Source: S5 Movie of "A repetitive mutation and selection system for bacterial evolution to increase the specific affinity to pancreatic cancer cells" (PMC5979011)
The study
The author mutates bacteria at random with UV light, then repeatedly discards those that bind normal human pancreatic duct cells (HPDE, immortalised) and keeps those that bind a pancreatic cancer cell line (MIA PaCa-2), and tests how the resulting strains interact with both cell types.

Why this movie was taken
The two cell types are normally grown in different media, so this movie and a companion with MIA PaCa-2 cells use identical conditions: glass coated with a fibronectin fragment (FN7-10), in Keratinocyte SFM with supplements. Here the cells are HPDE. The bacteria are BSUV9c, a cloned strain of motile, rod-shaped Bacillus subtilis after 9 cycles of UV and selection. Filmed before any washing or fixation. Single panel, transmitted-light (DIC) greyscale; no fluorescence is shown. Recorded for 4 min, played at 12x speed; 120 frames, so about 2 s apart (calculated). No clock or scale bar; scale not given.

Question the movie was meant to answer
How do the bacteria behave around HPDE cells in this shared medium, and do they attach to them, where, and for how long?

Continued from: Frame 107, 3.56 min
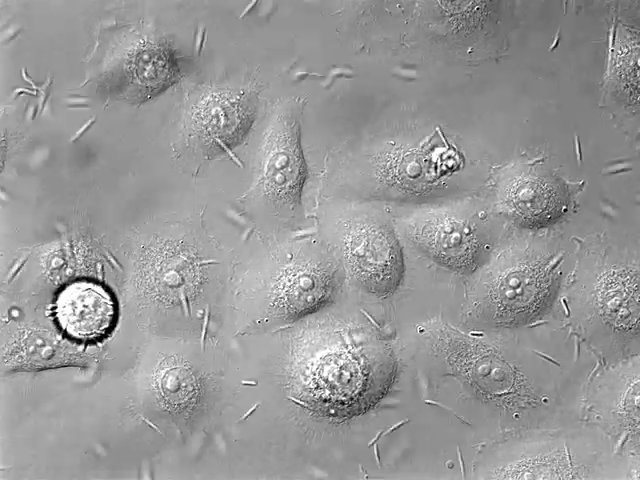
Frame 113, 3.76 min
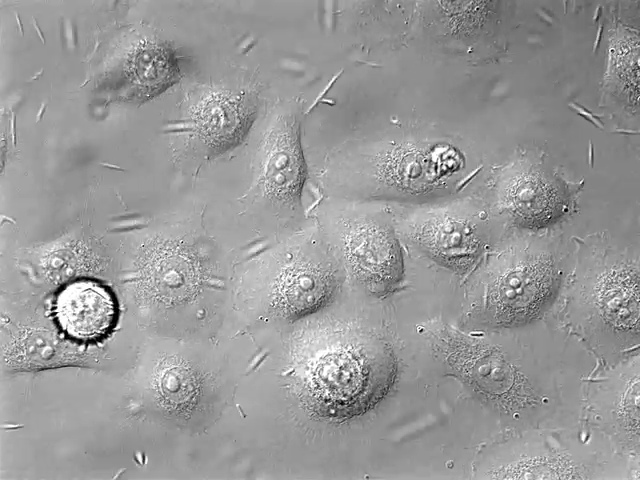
BSUV9c loses two more holds beside HPDE cells, leaving one unmoving rod. The rod on the outer flank of the cell below the right-hand one swings still further at 3.60 min and is gone by 3.63, after roughly 77 s. It had been pivoting about one end, so a bond near that pole probably gave way, though release itself cannot be seen. The rod projecting from the round cell's upper rim stays until 3.70 min and is gone by 3.73, after roughly 16 s. Only the elongated cell's rod keeps its place and angle, now for about 3.76 min, so a nonmotile bacterium or debris remains possible.

Short projections increase along the round cell's outer and lower rim, consistent with new or reoriented tethered rods. A short rod over bare coating lingers for about 10 s, but it creeps by roughly half its length while turning, so it is drifting or very weakly held and is poor evidence that the FN7-10 surface itself binds bacteria.

A rod over an oval cell leaves within 2 s, and those at the refractile body keep exchanging. HPDE shapes are unchanged.

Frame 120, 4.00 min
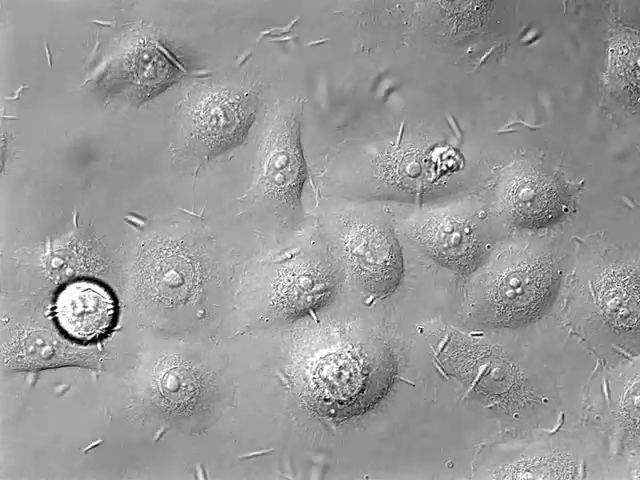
BSUV9c ends the movie as it began, repeatedly meeting HPDE cells and usually leaving them. A rod crossing the elongated cell's nucleus at 3.83 min is gone by 3.90, and rods newly over that cell at the end cannot be called attached. The rod creeping over bare coating is met by another at 3.83 min and both are gone by 3.87. One short hold appears at the lower edge of a central cell, left of the oval one: a rod projecting there at 3.93 min stays for about 4 s, probably tethered by one end to cell or coating.

The round cell's lower rim carries fewer projections, though several remain on its outer side, so this cluster also turns over, as expected from reversible tethering. Bent linked rods persist in the medium, probably unseparated daughters.

Only the elongated cell's rod stays fixed for all 4 min, so it is poor evidence for typical binding: it may be nonmotile or debris. Overall, contacts favour margins and the round cell, and mostly break within seconds, occasionally after a minute or more. That fits weak adhesion to HPDE, but comparison with MIA PaCa-2 needs the companion movie. HPDE shapes are unchanged in this interval.

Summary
HPDE cells stayed spread on the fibronectin fragment for 4 min, probably through integrins, without large shape change, while motile BSUV9c repeatedly collided with them. Small movements show that the cells were active: ring-like granules crept along the right-hand cell's margin and toward each other in a central cell, and the oval cell's margin drew in slightly. Flagellar swimming probably brings rods to a cell and also pulls weakly bonded ones away. Most rods over cell bodies left within 2 to 4 s. At margins a minority stayed longer: about 97 s at the right-hand cell's lower margin (gone by 1.65 min), about 105 s at the refractile body (gone by 1.82), about 44 s at the domed cell (gone by 1.24), and about 36 s as a parallel pair on the right-hand cell. One flank site held rods twice, for 32 s (gone by 2.02 min) and 77 s (gone by 3.63). Several rods swung before leaving, as expected if a bond near one pole gave way. Short projections, many probably tethered rods, persisted or turned over on the round cell; one at its lower right lasted about 105 s. One short object at the elongated cell's edge never moved. Bacteria did not build up on spread cells.

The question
The movie answers this well for where and how long. BSUV9c swims among HPDE cells, meets them often and usually leaves within seconds. Lasting contacts lie at margins, on the refractile body and around the round cell, for roughly 10 to 105 s, and all but one unmoving object eventually let go. The frames from 1.01 to 1.65 min show holds forming, loosening and failing, those from 1.71 to 2.02 min show four long holds lost, and those from 2.32 to 3.63 min show one rod pivoting about a fixed end and then leaving. In the MIA PaCa-2 companion (S6 movie), in the same medium, BSUV9c behaves differently: ranks of parallel rods line many cell edges from the first frame, some persist for all 3 min, and free swimmers are few. Two-second sampling can mistake exchange for persistence, and DIC cannot tell cell binding from coating binding. The fields also differ in cell crowding, and the time since bacteria were added is not given. A contrast between cell types is therefore visible, but its size, and the share due to selection, need counts that include the parent strain in this medium.

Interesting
1. The round cell carries a cluster of projections from start to end. Geometry may be enough to explain it: swimming *Salmonella* stops at rounded cells and even at glass beads, because near-surface swimmers run into obstacles (PMC3406100). Different surface molecules on a mitotic or detaching cell are an alternative. Confidence is low: it is one cell, its rim makes rods easier to see, and some projections may be retraction fibres. Fluorescent bacteria, z-stacks, inert obstacles of the same shape, and mitotic and death markers would test this.

2. Several marginal rods pivot before disappearing, suggesting bonds near one pole or through a flagellum. On the flank below the right-hand cell, one rod turned through about 60° around an unmoving end, at almost the spot where an earlier rod had been held. Confidence is high for pivoting and low for the molecule. Fast imaging of flagellin-deletion and paralysed-flagella mutants, on cells and on bare coating, would separate adhesion from thrust.

3. Bent, linked rods recur in the medium, including at 4.00 min. They are probably unseparated daughters. In *B. subtilis*, SigD drives autolysin and flagellar genes, giving separated motile cells (PMC13277317), so low SigD activity could leave chains, but ordinary division would also give linked pairs. Similar bent rods appear in the wild-type movie with HPDE (S3), so UV mutation is not needed to explain them. Confidence is moderate for linkage and low for cause. Comparing chain lengths with the parent at matched growth phase would test it.

